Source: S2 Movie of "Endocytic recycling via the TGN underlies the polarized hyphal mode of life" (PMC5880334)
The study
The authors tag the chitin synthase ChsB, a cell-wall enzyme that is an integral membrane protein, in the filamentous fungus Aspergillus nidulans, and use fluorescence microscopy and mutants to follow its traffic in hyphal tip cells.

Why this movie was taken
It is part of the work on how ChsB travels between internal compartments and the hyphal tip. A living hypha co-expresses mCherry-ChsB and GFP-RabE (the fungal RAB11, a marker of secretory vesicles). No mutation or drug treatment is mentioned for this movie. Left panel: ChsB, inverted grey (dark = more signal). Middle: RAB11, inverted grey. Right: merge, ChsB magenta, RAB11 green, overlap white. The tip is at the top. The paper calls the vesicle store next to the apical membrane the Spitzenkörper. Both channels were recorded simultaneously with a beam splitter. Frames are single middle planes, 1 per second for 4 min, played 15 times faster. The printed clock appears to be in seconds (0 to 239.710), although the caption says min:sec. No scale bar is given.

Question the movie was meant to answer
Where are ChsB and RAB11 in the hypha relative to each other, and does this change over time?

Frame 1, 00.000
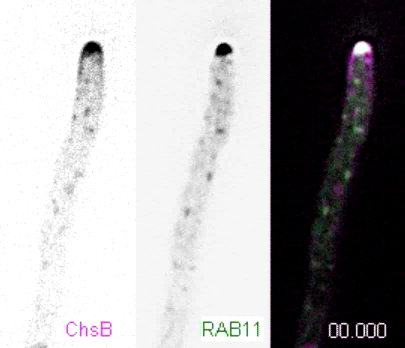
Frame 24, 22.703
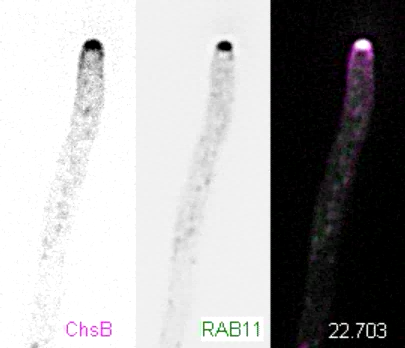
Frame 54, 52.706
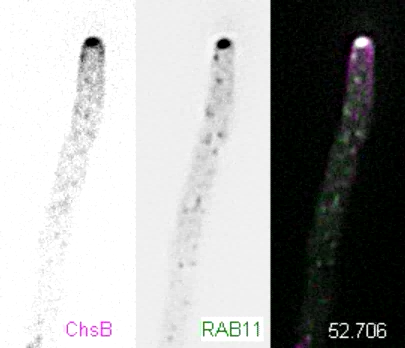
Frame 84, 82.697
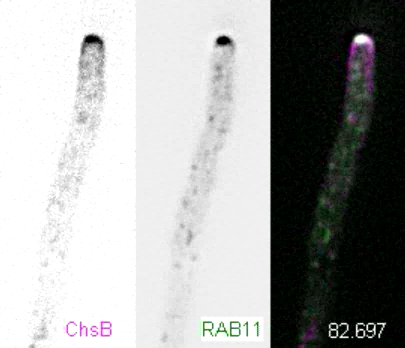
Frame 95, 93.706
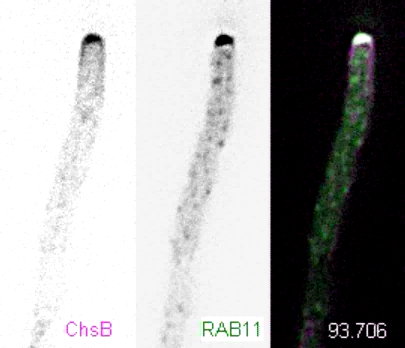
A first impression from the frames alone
Strong ChsB contracts to a small core inside a RAB11 cap that stays wide. Frames: early on, saturated ChsB fills the dome and runs onto the flanks, so RAB11 looks like the smaller body inside a ChsB collar. From about the middle of the movie the nesting reverses: ChsB is a small central core and RAB11 a wider cap with a ChsB-poor fringe (for example frames 95, 165, 203 and 241). Known: in other fungi chitin synthases lie in the Spitzenkörper core, with other vesicles around it. Inference: fading mCherry may be unmasking a layered store, or ChsB loading may fall while RAB11 vesicles still arrive, so that RAB11 vesicles lacking ChsB accumulate. The confounds are serious: both channels saturate, mCherry probably bleaches, and RAB11 display jumps near frame 89.

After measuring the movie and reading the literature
Shrinking ChsB core: mostly fading, clipping, display jumps
In one growing fungal tip, the chitin-making enzyme appears to shrink to a small core inside a wider vesicle cap, but most of this can be produced by its signal dimming while both channels are overexposed and the brightness setting of the vesicle channel jumps twice.

The test that would settle this, unsaturated profiles with a bleach control and swapped tags, cannot be run on this movie. What follows concerns one hypha.

At the growing tip, chitin synthase ChsB sits in the apical membrane and in the Spitzenkörper, the vesicle store that also holds RAB11 vesicles. The first reader saw ChsB shrink to a core inside a RAB11 cap that stays wide. The picture is visible, but most of it can come from brightness rather than geometry.

The black ChsB patch does shrink, from about 100 clipped pixels to 15-25. RAB11 appears to shrink and regrow, but in two single-frame steps, at frames 24 and 89, where the whole RAB11 panel is rescaled, background included, and the ChsB panel is not. On a common scale, RAB11 area at a fixed high level is constant to about 10% in all seven windows. In the grey panels, clipped RAB11 already matches or exceeds ChsB in frames 1-23, though the merge shows the opposite. So there is no clean mid-movie reversal.

Does ChsB contract or fade? If it only fades, late contours match early ones with one brightness factor. They nearly do, down to 0.60 in the grey panel and about 0.70-0.75 in the merge. The factor is flat in four of six grey windows. It rises slightly in two, and in three of three comparisons with later reference windows, which favours some contraction; in the merge it falls in five of six, which does not. Simulated controls show that a large contraction alone would not fit the final window, but that a contraction of about 10% combined with fading would pass unnoticed. When ChsB drops below the ceiling (frames 221-231) it is still 16.8 pixels wide at half maximum, with the same centre as RAB11 within about a pixel. RAB11 is clipped throughout, so its width is only bounded: at most 15.7 pixels in frames 56-88, 19.2 late. A modest shell is not excluded.

The cause of the fading is untested. The authors say work with these two markers was hampered by photobleaching. Against bleaching alone, the tip falls to 0.50-0.58 of its start and the subapical region only to 0.72.

The paper claims strict colocalization and draws an unlayered store. The nearest known result is Neurospora, where chitin synthases occupy the core and the RAB11 homologue the outer layer. This movie neither shows nor refutes that for Aspergillus. I judge the finding mainly a display and fading artefact of low interest; equally, two clipped channels are weak evidence for strict colocalization within the store.

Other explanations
(1) Real partial loss of ChsB from the tip, on top of bleaching (about 35% as a contributor; compatible with the best explanation). For: tip 0.50-0.58 vs subapical 0.72; by eye, the GFP-ChsB kymograph of Fig 6A has a tip band that pales and thins (not measured). Against: no bleach control, clipped background, n = 1; focus or background could do the same.
(2) Standing layers, ChsB core in a RAB11 shell, unmasked by fading (about 12%). For: known in Neurospora. Against: late ChsB is 16.8 px wide against a RAB11 upper bound of 19.2 px; in frames 56-88 RAB11 is at most 15.7 px; centres coincide. Not excluded.
(3) Mild true contraction (~10%) plus fading (about 20% as a contributor). For: rising factor in 2 of 6 grey windows and 3 of 3 later-reference comparisons; matching controls. Against: 4 of 6 windows flat, merge panel opposite. Contraction alone at constant brightness: under 3%.
(4) RAB11 vesicles lacking ChsB accumulate (about 5%). For: RAB11 cytoplasm and low-level skirt rise (>90: 216->302 px). Against: high-level area constant; haze outside the wall also rises, so blur or stray light is as likely.

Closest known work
Nearest: PMC7389182 (Neurospora review; opened in passages): chitin synthases in the SPK core, YPT-31 (RAB11) in the outer layer. Same layering as the finding proposes; it is a standing layout in another fungus. Left as new, if real: the same layering in A. nidulans and a change over minutes; neither is shown here.
PMC5880334 (source; opened in passages): same movie, claims strict colocalization, notes photobleaching; does not describe the contraction.
PMC4502456 (Zymoseptoria; opened in passages): Rab11 is a dot in the SPK, no sub-localization seen; no chitin synthase compared.
PMC10163080 (A. nidulans ChsB; opened in passages): ChsB at SPK and tip surface; the requested words gave no RAB11 comparison.
PMC7967022 (Zymoseptoria; abstract only): chitin and glucan synthases share vesicles.

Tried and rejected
Duplicate frames: none. Merge panel to escape clipping: its red falls below the ceiling only around frames 221-231, its green is always clipped. Early ChsB and all RAB11 half-maximum widths are bounds and were not used as proof of equal width. Tip positions of the channels diverge by ~2.5 px, but a fixed-level edge shifts with brightness; not treated as displacement. My first statement that the ChsB curve collapse separates fading from contraction was too strong: added controls show it separates only large contraction. S1 Movie cannot test the claim. Searches gave no dynamic core-to-shell change.

